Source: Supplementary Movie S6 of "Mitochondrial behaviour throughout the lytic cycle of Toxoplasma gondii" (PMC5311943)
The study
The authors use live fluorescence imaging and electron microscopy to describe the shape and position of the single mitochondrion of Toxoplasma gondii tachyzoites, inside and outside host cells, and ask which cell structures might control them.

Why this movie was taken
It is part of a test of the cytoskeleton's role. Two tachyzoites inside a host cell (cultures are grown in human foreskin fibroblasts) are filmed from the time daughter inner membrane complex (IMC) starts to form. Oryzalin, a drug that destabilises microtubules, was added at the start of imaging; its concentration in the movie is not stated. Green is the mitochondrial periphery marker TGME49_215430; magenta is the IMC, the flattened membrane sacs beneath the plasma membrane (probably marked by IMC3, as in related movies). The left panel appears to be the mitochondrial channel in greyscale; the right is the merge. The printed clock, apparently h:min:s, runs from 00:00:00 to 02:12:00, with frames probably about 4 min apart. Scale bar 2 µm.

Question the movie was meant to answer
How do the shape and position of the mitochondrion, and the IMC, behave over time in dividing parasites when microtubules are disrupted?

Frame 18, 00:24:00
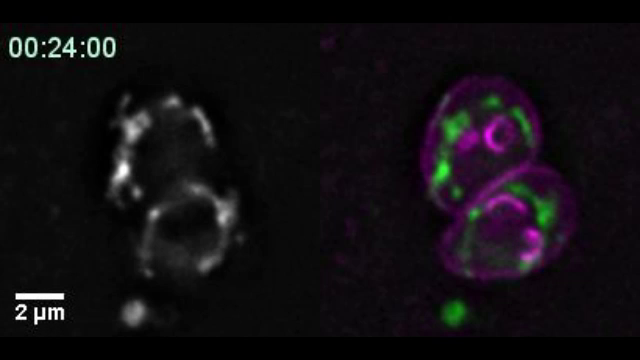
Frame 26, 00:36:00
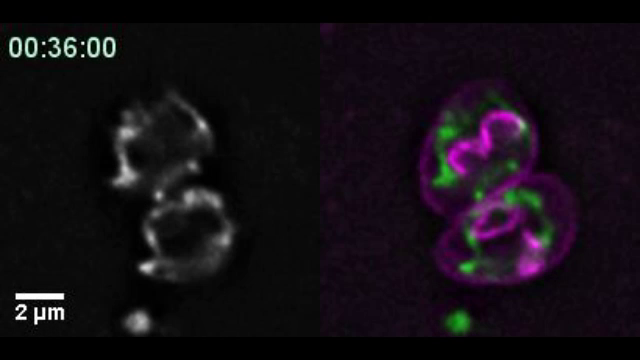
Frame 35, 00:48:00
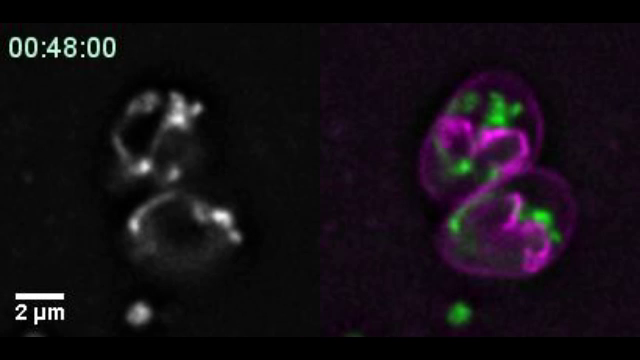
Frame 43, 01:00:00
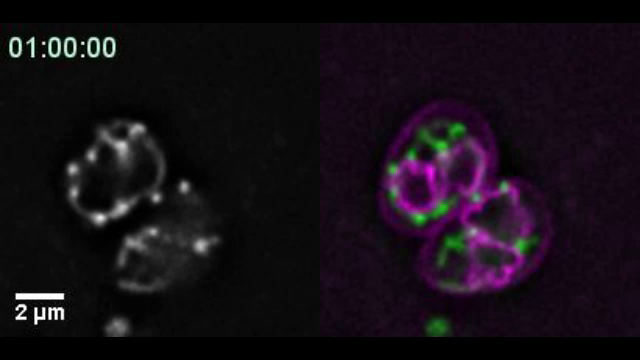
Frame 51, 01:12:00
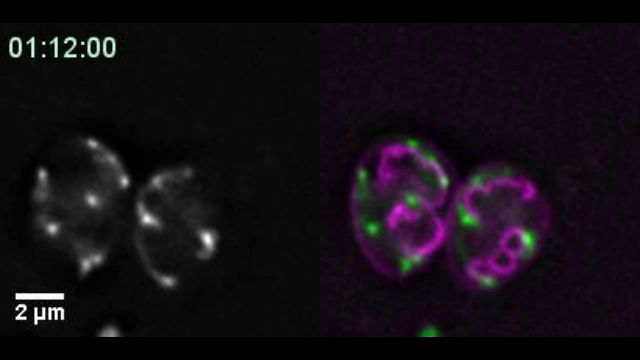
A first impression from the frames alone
The mitochondrion is kept off the concave face of daughter sheets that look open, then lines that face around emergence. Seen: at 24, 36 and 72 min the daughter IMC profiles include wide arcs and cups open by 1.5-3 µm, far wider than a mitochondrial tubule. The mitochondrion nevertheless lies on the convex face or beyond the rims, in places close enough to overlap the IMC signal (tip of the larger upper arc at 36 min, outer face of the upper left cup at 72 min). At 96-108 min strands lie on the concave face, inside the IMC lobes. Known: in untreated parasites the mitochondrion also stays outside until late. Inference: a narrow bud opening is probably not what excludes it here. Either the concave space is filled (nucleus, apicoplast, Golgi) or the IMC faces differ in their ability to bind mitochondrion until a late switch. The near-contact with the outer face raises the possibility that the daughter IMC engages the organelle before entry. The openings may be closed outside this plane.

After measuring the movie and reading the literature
Mitochondrion mostly stays outside open daughter shells
In two drug-treated Toxoplasma parasites, 8 of 9 traced open daughter shells held less mitochondrial signal inside than just outside, and strands lined the shells later, but the two untreated parasites filmed in the same paper show the same pattern with open shells (6 of 6).

When Toxoplasma divides, two daughters assemble inside the mother as cups of inner membrane complex (IMC). The single mitochondrion normally stays outside and enters last. The first reader saw that under oryzalin the cups gape, yet the mitochondrion keeps to their outer face, and asked whether the faces differ.

Limits first. The decisive tests cannot be run: there is no z-stack to show whether cups close out of plane, no nuclear label, no tether mutant and no second oryzalin movie. One test came out mostly against the claim: placing each enclosed area at random within its parasite at matched depth, only 1 of 7 profiles was emptier than chance (combined p=0.046 with dependent profiles). The largest cup on the left at 72 min is brighter inside than outside, and spots lie at mouths at 48 and 72 min.

What is seen, in two parasites and 12 images: mouths of 1.1-2.6 µm in plane, with the interior dimmer than the surrounding band in 8 of 9 traced profiles at 24-72 min. Strands line the lobes at 96-108 min. Patches of matched size in the 108-min lobes are typically brighter than the early interiors in 9 of 9 comparisons, but up to 35% of late patches are just as dim, so one small dark interior proves little. The 84-min image cannot be scored. The observation is a tendency, not a rule.

Untreated movie S1 is the useful comparison. Two parasites give six open buds at 30-45 min, mouths 0.9-1.4 µm, interior dimmer in 6 of 6, though two ratios are near 1 and none beats random placement. The inside/outside ratios do not differ detectably from the treated ones (p=0.53), with little power. So a narrow mouth probably does not exclude the organelle at mid-budding in these untreated cells either, and gaping is not a drug-specific revelation, although the widest treated mouths exceed those in S1. Overlap with the outer face occurs at 2 of 5 treated profiles and also in S1; it does not support early engagement by the daughter.

The source paper reports late exclusion and entry into oryzalin daughters, and Fig S3b shows this movie at 1:00 and 1:48. Later papers report late entry along the IMC and a tether on entry; a mutant lacking basal assembly is also read as late entry.

I conclude, at about 70%, that known late entry recurs in these two treated parasites. What remains new is small: some wide-open profiles are mostly empty. The cause is untested; passive position and a filled cup are simpler than a switch in the IMC face.

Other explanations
1. Default peripheral position (about 50%, compatible with the main reading): the organelle lies at the mother edge and buds grow inward. For: random placements rarely differ (1 of 7). Against: small arc at 36 min (P=.03), combined p=0.046, 48-min left cup ratio .10.
2. Concave space filled by nucleus/Golgi/apicoplast (about 50%, overlaps 1): Fig S1b shows DAPI inside untreated daughters with mitochondrion outside. Untested in S6.
3. Cups closed out of plane (about 30%): a closed loop is seen at 36 min. Untested.
4. IMC faces differ in binding until a late switch (about 12%): a tether reported on entry fits, but nothing measured here favours it over 1-2.
5. Daughter IMC engages the organelle before entry (about 6%): overlap at 2 of 5 faces, at diffraction scale, beside the mother IMC, and also in untreated S1.

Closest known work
Nearest: PMC5311943 (opened), the source, same movie: late entry into misshapen oryzalin daughters. Left as new: only that some profiles (4 of 7 with mouths of 1.5 µm or more) are mostly empty while open in plane.
PMC9845740 (opened, passages): untreated; branches excluded until the latest stage, then move along the IMC scaffold. Same sequence, no drug.
PMC11486366 (opened, passages): mitochondrion last to divide; LMF1/IMC10 tether on entry; delay without MyoA. No oryzalin in passages read.
PMC2924399 (opened, passages): MORN1 knockout without basal assembly, mitochondrion between nuclei, read as late entry; different perturbation, static.
PMC12421850 (opened, passages): oryzalin 2 h disorganises daughter IMC markers; division continues; no mitochondrial result found.
PMC4134349 (opened, passage): very late mitochondrial incorporation.
Nishi 2008, the primary organelle study cited by these, was not found and not read.

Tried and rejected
Frame repeats: 12 real images. Misregistration: none. Normal-offset bands fold on the concave side at tight curvature; replaced by enclosed cores. In those bands the 72-min upper cup was also brighter inside (.174 vs .158). Random placement: mostly not significant in S6 or S1. An unmatched late control (p95 0.78-0.85) overstated the contrast; size-matched version used. Pooled depth profile: uninformative. Wall-gap choice: no change in direction. S1 bar found late; 18.2 used in a check, 18.6 correct. Waypoints and late lobes were placed by eye; one S1 trace (45 min, left) is imperfect.

